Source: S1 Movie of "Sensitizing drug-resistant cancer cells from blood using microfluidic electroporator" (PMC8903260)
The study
The authors trap human non-small cell lung cancer cells (HCC827, gefitinib-sensitive or gefitinib-resistant GR6) in microscale vortices inside a PDMS chip, apply electric pulses, and exchange solutions around the trapped cells to deliver dyes or drugs.

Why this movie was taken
It belongs to the tuning of electroporation conditions with a membrane-impermeant dye. Cells are pre-stained with NucBlue (Hoechst 33342, DAPI channel), which marks nuclei and is used to see the trapped cells. YOYO-1 (FITC channel, green) is a nucleic-acid dye that intact membranes exclude. Trapping chambers have patterned planar gold electrodes on a glass floor; cells circulate in the flow. The standard protocol is 10 pulses of 1 ms, 1 s apart. Inverted fluorescence microscope. Title cards and printed labels mark the steps; one section is labelled "EP & YOYO-1 Solution Incubation, Fast Forward (4x)" (EP = electroporation). Which HCC827 line, the voltage, the frame interval and the scale are not stated for this movie.

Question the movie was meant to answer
Does the YOYO-1 signal in the chamber change during electroporation and dye incubation, and if so, where and when?

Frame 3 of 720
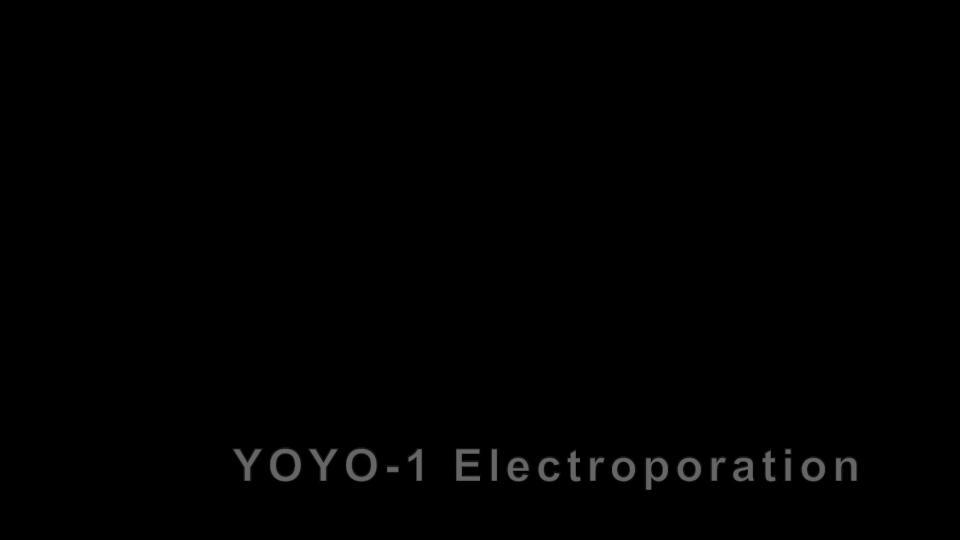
The system is a population of living HCC827 lung cancer cells held in suspension by fluid vortices, and the experiment asks whether electric pulses open their plasma membranes. An intact lipid bilayer keeps out YOYO-1, a large, multiply charged dye that barely fluoresces in solution but brightens several hundredfold when it binds nucleic acid. Hoechst crosses intact membranes and binds DNA, so it marks each nucleus whether or not the cell is permeable. In other work, a pulse charges the membrane until the added voltage, largest at the poles facing the electrodes, drives water-filled defects through the bilayer. Small ions pass at once, bulkier dyes more slowly, and the membrane reseals over seconds to minutes. Cells tumbling in a vortex probably present different faces to successive pulses, which would spread the permeabilised area.

A rising YOYO-1 signal that moves with the cells would therefore report dye entry and binding to RNA and DNA; on its own it cannot separate reversible poration from lethal rupture, since dead cells stain too. A diffuse rise across the chamber could instead be free dye or nucleic acid leaked from lysed cells.

This frame is only the title card, "YOYO-1 Electroporation", so no cells are visible and their state before pulsing is still unknown.

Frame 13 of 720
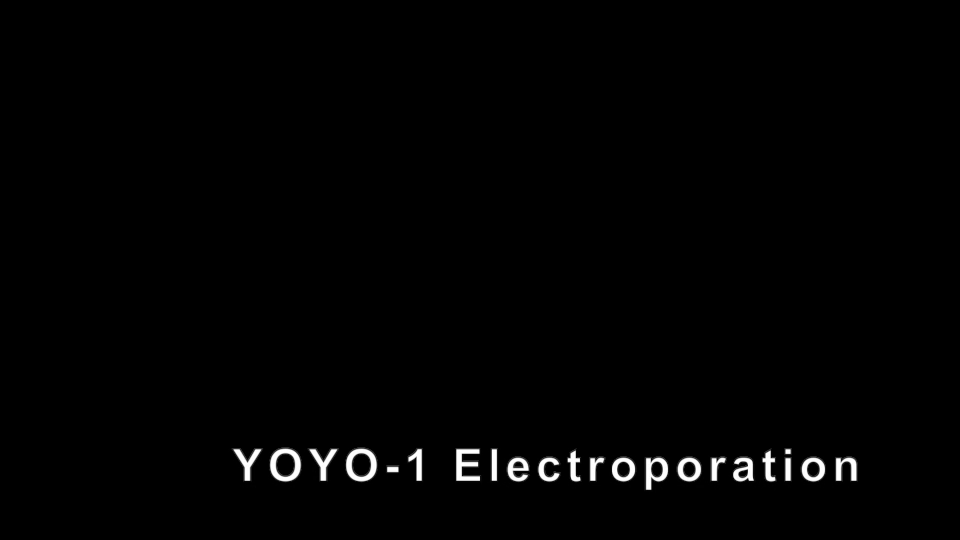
The HCC827 cells are still not in view, so nothing can yet be said about their membranes or about YOYO-1 entry. Only the title card has faded up to full brightness, and that brightening is lettering, not dye fluorescence; the dark field around it is likewise not a pre-pulse YOYO-1 baseline.

The baseline has to come from the first chamber images. Ideally these would show Hoechst-marked nuclei circulating in the vortex with little YOYO-1 signal once the dye is present and before any pulse. Cells already bright with YOYO-1 at that stage would probably have been damaged earlier, for instance by handling or by shear on entering the chip, and would have to be discounted when judging what the pulses do.

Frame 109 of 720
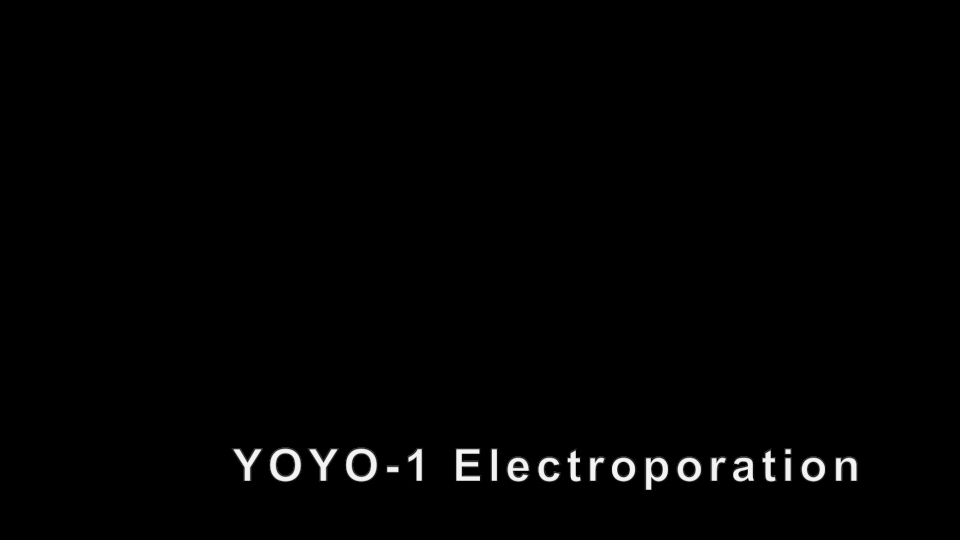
The HCC827 cells remain out of view: the same title card has been held through frame 109, so this stretch carries no information about their membranes, their nuclei or YOYO-1 entry. The slight dimming of the lettering is probably the start of the card's fade-out, not a loss of fluorescence.

These frames should therefore not be counted as incubation or pre-pulse time. Any delay between pulsing and dye uptake has to be measured from the first labelled chamber images, and within the section marked as 4x fast forward, dye entry and any membrane resealing would look four times faster than they were.

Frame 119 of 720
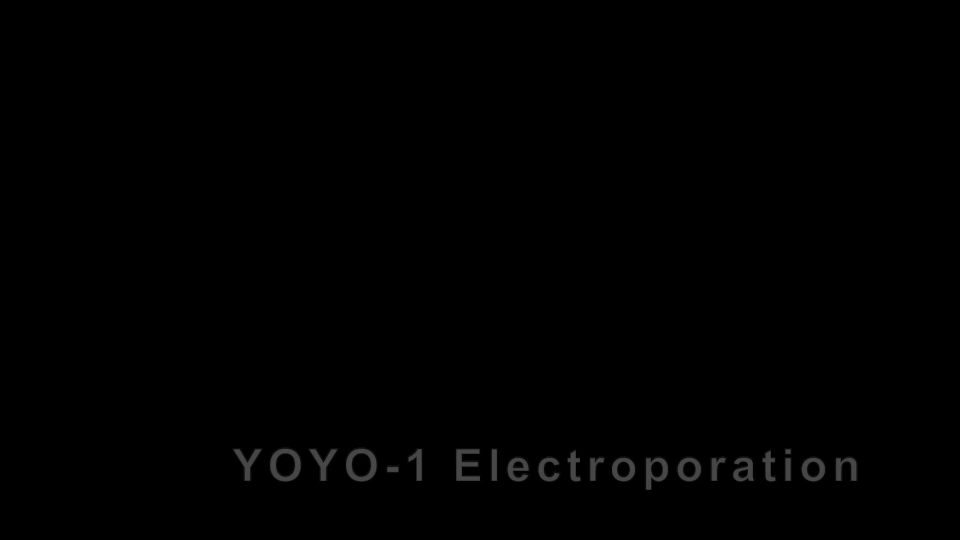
The HCC827 cells have still not appeared, so their membranes, nuclei and YOYO-1 uptake remain unobserved. The title lettering dims steadily through this interval, which confirms the earlier guess that the card was fading out; no nucleic-acid dye is being lost or bleached here.

The dark field says nothing about whether the trapped cells exclude YOYO-1, because no chamber is being imaged. When the chamber does appear, the first thing to establish is which channel is shown: Hoechst-marked nuclei would only show that cells are held in the vortex, whereas YOYO-1 signal would bear on whether their membranes are open.

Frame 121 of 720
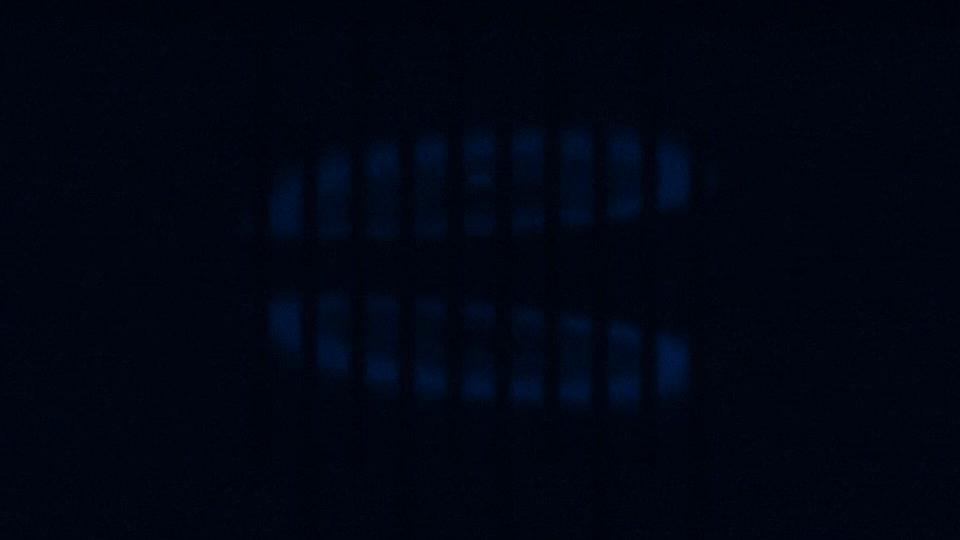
HCC827 cells are now in view, held in two recirculating vortices, one on each side of a dark central gap that is probably the main flow stream. The signal is evidently Hoechst, so it marks nuclei and not open membranes, and whether the cells exclude YOYO-1 is still untested. Each vortex carries its nuclei mostly around a closed loop with a dimmer core, which suggests the cells settle on preferred orbits, probably set by inertial lift and the recirculating flow; in similar chambers, lift pushes large enough cells across the boundary of the main flow into the vortex, where they stay orbiting (PMC6780945). Individual nuclei blur into continuous bands, presumably because they travel far during one exposure. The brighter loop ends could reflect cells slowing as they turn, or the two arms converging there.

The regular dark stripes are probably the opaque gold electrodes blocking light from below, not cell-free zones. Cells orbiting across them would pass repeatedly through strong and weak field regions, probably evening out their exposure. The chamber appears at full strength at once, so this dim level is the working Hoechst baseline.

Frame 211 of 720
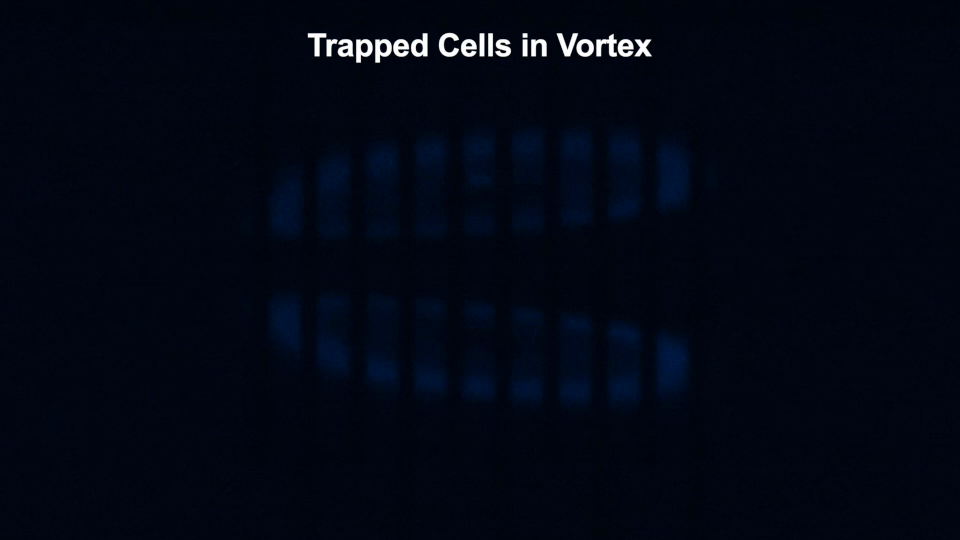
The HCC827 cells are labelled as trapped, and their Hoechst-marked nuclei fill the same two orbits, but this stretch holds one camera exposure on screen. It therefore shows where the cells circulate, not how steadily the vortices retain them; cell loss, capture or a change of orbit between these frames could not be seen.

Inside the upper loop is one small compact patch of nuclear signal, while the surrounding nuclei blur into bands. Because it stays sharp within a single exposure, it was nearly still while that exposure was taken. It is probably a cell or two turning slowly near the vortex eye, or a cell stuck to the glass; a stuck cell would not tumble, and so would experience the pulses from a fixed orientation.

Nuclear signal locates the cells but does not report membrane integrity, and this channel cannot show YOYO-1 uptake.

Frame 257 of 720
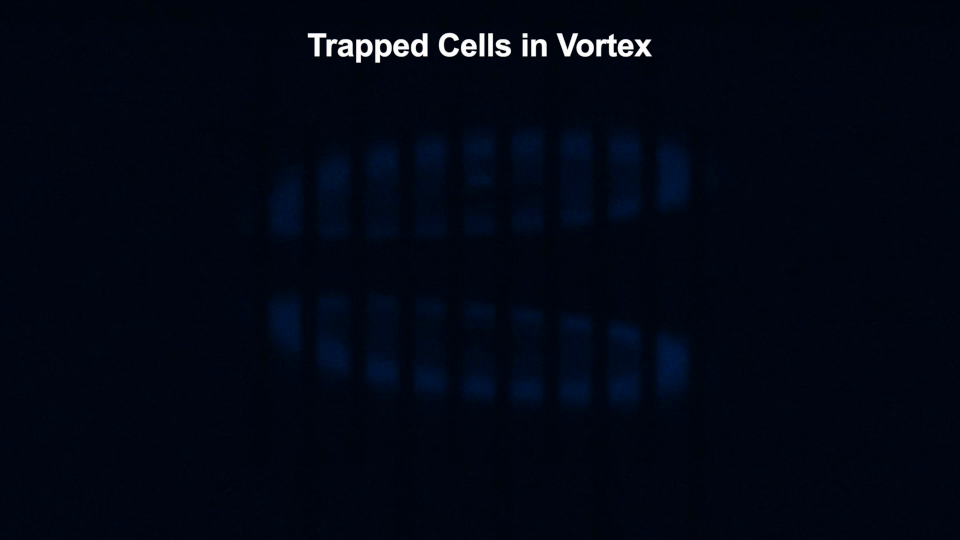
The HCC827 cells give no new information here, because the same exposure of the Hoechst-marked nuclei is still being held. Its unchanged loops and brightness should not be read as a steady trapped population, or as capture and escape being in balance.

The small patch in the upper vortex lies close to the middle of the loop, roughly equidistant from its two arms, which favours a cell or small group held near the slow-moving vortex eye, although a cell stuck to the glass there is not excluded. A cell in the eye would probably stay within a narrow part of the electrode field instead of sampling all of it.

This view is the Hoechst channel only, so it provides no YOYO-1 baseline.

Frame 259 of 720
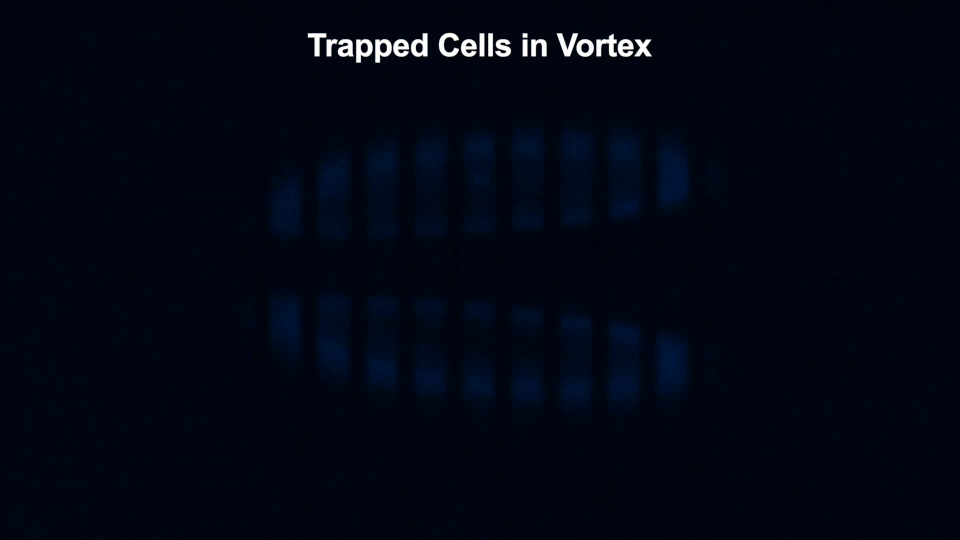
The HCC827 cells are still trapped in a second, separate exposure, which gives the first real test of retention. Their nuclei occupy the same paired orbits, and the orbital Hoechst signal is only about 4% lower, a difference that a slightly different set of passing nuclei or some bleaching could produce. The vortices have therefore not lost a large share of their cells between the two exposures, although the real time separating them is not stated.

The patch near the eye of the upper vortex keeps its place and brightness across the two exposures but looks a little more compact. That fits a cell or small cluster turning slowly there, or one stuck to the glass.

The dark stripes continue faintly beyond the nuclear loops, which supports the earlier reading that they are electrodes fixed to the chamber floor and not gaps in the circulating cells. Membrane permeability remains untested, because no pulse or YOYO-1 step has yet been labelled.

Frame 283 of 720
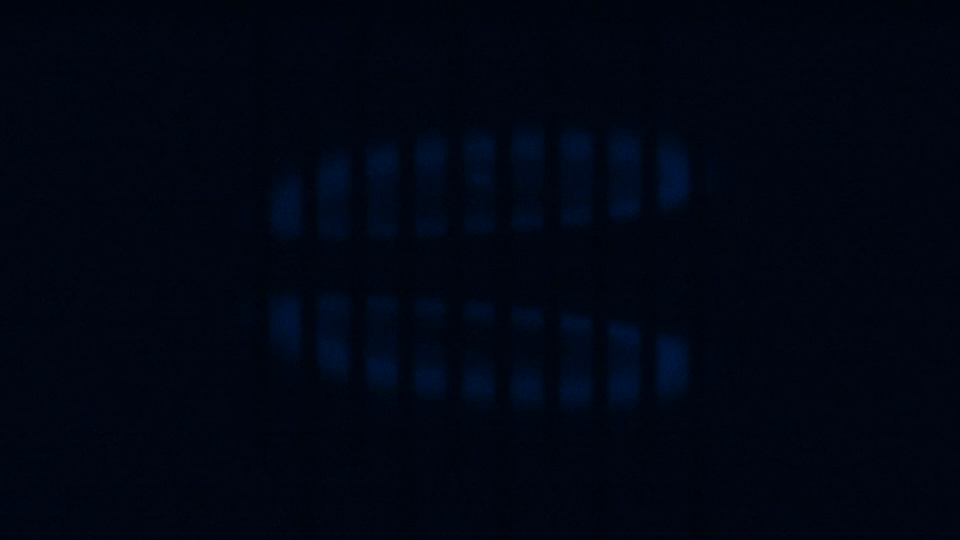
The HCC827 cells give no further retention data here, because the second Hoechst exposure is simply held while the trapping label fades. The label's removal probably marks the end of a movie section, not a pulse or a solution switch reaching the chamber.

The trapping baseline thus rests on two separate exposures that agree closely in orbit shape, brightness and the position of the patch in the upper vortex. The patch staying in one place across both, while nuclei blur past on either side, fits a cell or stained fragment stuck to the glass, though one turning slowly at the vortex eye is still possible. None of this says anything about membrane permeability.

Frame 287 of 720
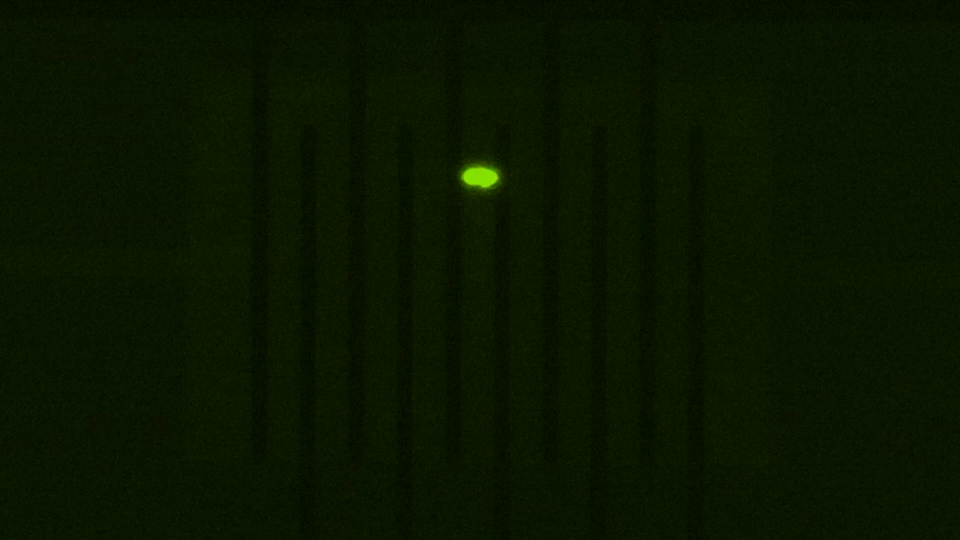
The circulating HCC827 cells contribute no detectable YOYO-1 signal: the view has switched to the FITC channel, and the paired orbits so clear with Hoechst leave no matching bands. If dye is already in the chamber, their membranes are still excluding it; if not, this is only the background before dye arrives. The faint, even glow filling the chamber and inlet channel could be free dye or background fluorescence from the fluid, so it does not settle which.

The exception is one intensely bright object, exactly where the stationary Hoechst patch sat in the upper vortex. It is probably a dead or ruptured cell or cluster, stuck to the glass and stained earlier, though autofluorescent debris would also show in both channels. Since it appeared with the channel change, it is not evidence of electroporation and should be left out of later uptake measurements. The interleaved dark fingers, entering alternately from opposite sides, strengthen the electrode reading.

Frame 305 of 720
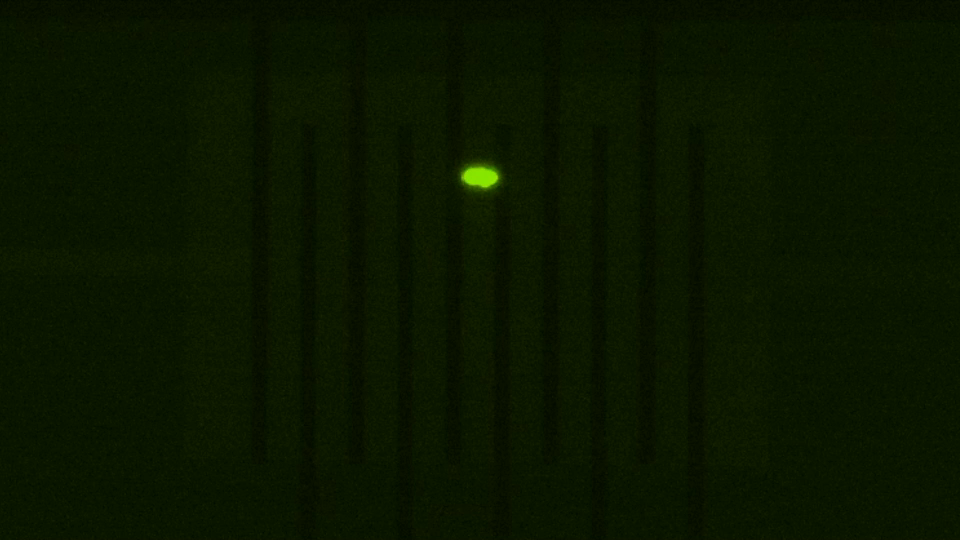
The circulating HCC827 cells still give no detectable YOYO-1 signal: no bands form along the two orbits that Hoechst marked, and the faint glow of the fluid neither rises nor spreads between the two separate exposures in this stretch. This gives a short FITC background for judging later uptake. It cannot show that the membranes are excluding dye, because neither dye delivery nor a pulse has been labelled.

The bright object in the upper vortex keeps its place and shape. That fits a dead cell or cluster stuck to the glass, or autofluorescent debris. Its signal is already at the top of the recorded range, so it could still be gaining dye without looking brighter. A faint haze extends from it between two neighbouring electrodes, but the haze was already there and stays straight instead of curving with the vortex. It is therefore probably scattered light, although slow leakage of stained nucleic acid is not fully excluded.

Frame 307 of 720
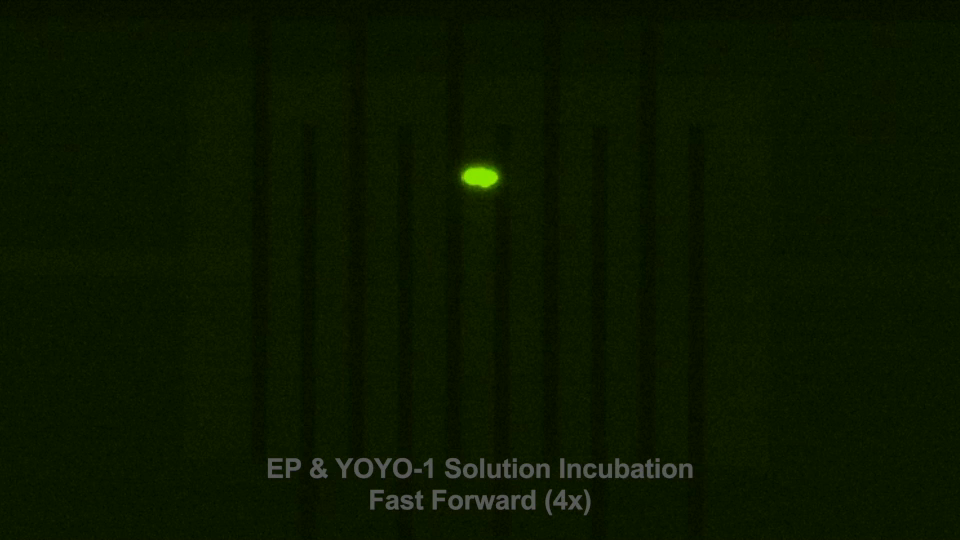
The circulating HCC827 cells cannot be reassessed here, because the label for electroporation and dye incubation fades in over the same held exposure; the orbits remain without YOYO-1 signal only because nothing new has been imaged. The label places this stretch at or near the start of the treatment but does not mark the instant of the first pulse or the arrival of dye.

A dark chamber at this point does not mean the pulses have failed. If the standard protocol was used, the ten pulses span about nine seconds, or a little over two seconds of playback at 4x. In other work, cyanine dyes of this kind keep entering for minutes after pulsing (PMC5861730), so signal in the cells could lag well behind membrane opening. The fast-forward may also have begun at the switch to FITC, before its label appeared, so the earlier dark stretch may cover more real time than it seemed.

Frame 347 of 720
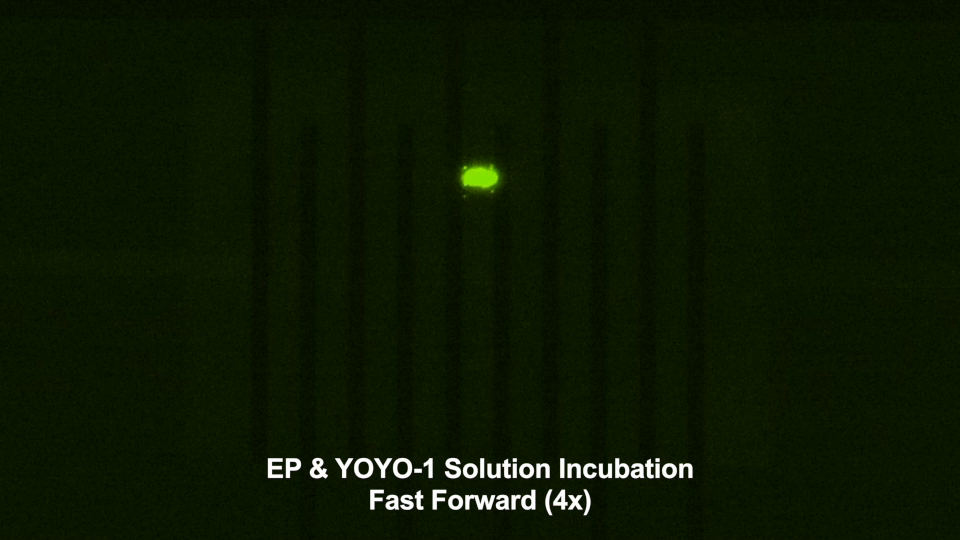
The electric pulses have probably begun, although the circulating HCC827 cells still show no detectable YOYO-1. Neither orbit gains signal as the label comes up to full strength, so dye has not yet entered, or too little has bound nucleic acid to show in fast-moving cells. The fluid keeps its faint glow, with no sign of widespread lysis.

The stationary object, probably a stuck dead cell or cluster, keeps its place, but tiny bright specks appear around it. They are faint in one exposure and stronger in the next, and they sit exactly where its glow meets the edges of the two neighbouring electrodes. That placement suggests small gas bubbles on the metal scattering its light. In the same study's drug-electroporation movie, dark specks line the electrode edges at each of ten evenly spaced events labelled as pulses and clear in between, and bubble formation with direct-current pulses is a known problem in vortex electroporators (PMC5357946). Stained fragments shed by the object are the alternative, but they would not be expected to line up with the electrodes.

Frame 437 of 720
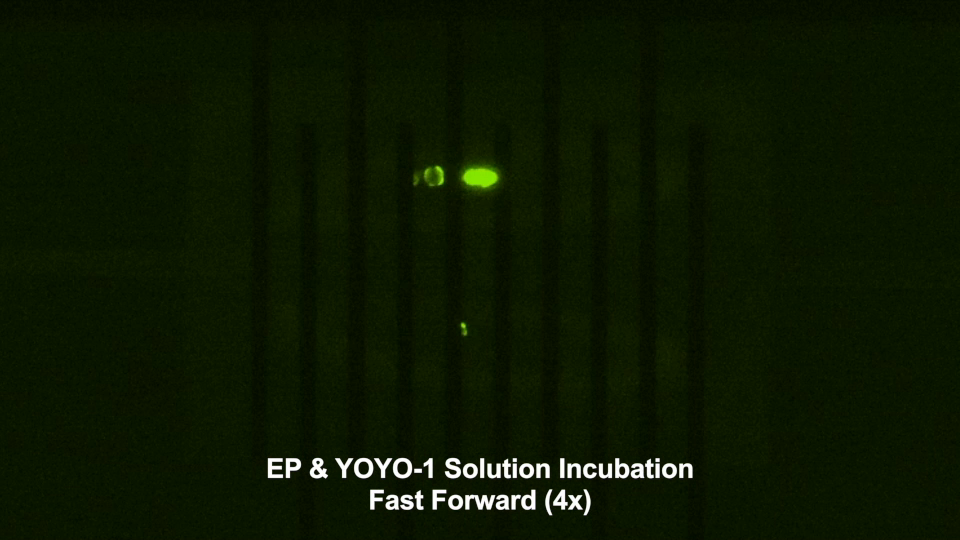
The HCC827 cells have begun to take up YOYO-1. Signal along both orbits is hinted at about midway through this interval, clearly exceeds the earlier background by frame 391 and roughly doubles by the end, while the main stream does not rise. The electrode-edge specks persist through several exposures and are gone by about frame 407. If they are bubbles made by the pulses, uptake starts during or just after the pulse train, as expected for dye crossing newly permeabilised membranes.

Beside the old bright object in the upper vortex, a diffuse patch appears at about the same time as the orbital signal, resolves into a ring with a smaller fragment next to it and strengthens steadily in place. This fits dye crossing a leaky membrane and binding RNA and DNA, perhaps near the rim first. In the lower vortex, faint signal shifts from place to place near the eye, then becomes a compact, bright paired spot within one exposure. Such a jump fits a stained cell or fragment coming to rest on the glass more than gradual filling. With no pulse mark on this recording, cells already damaged that stain as dye arrives remain an alternative.

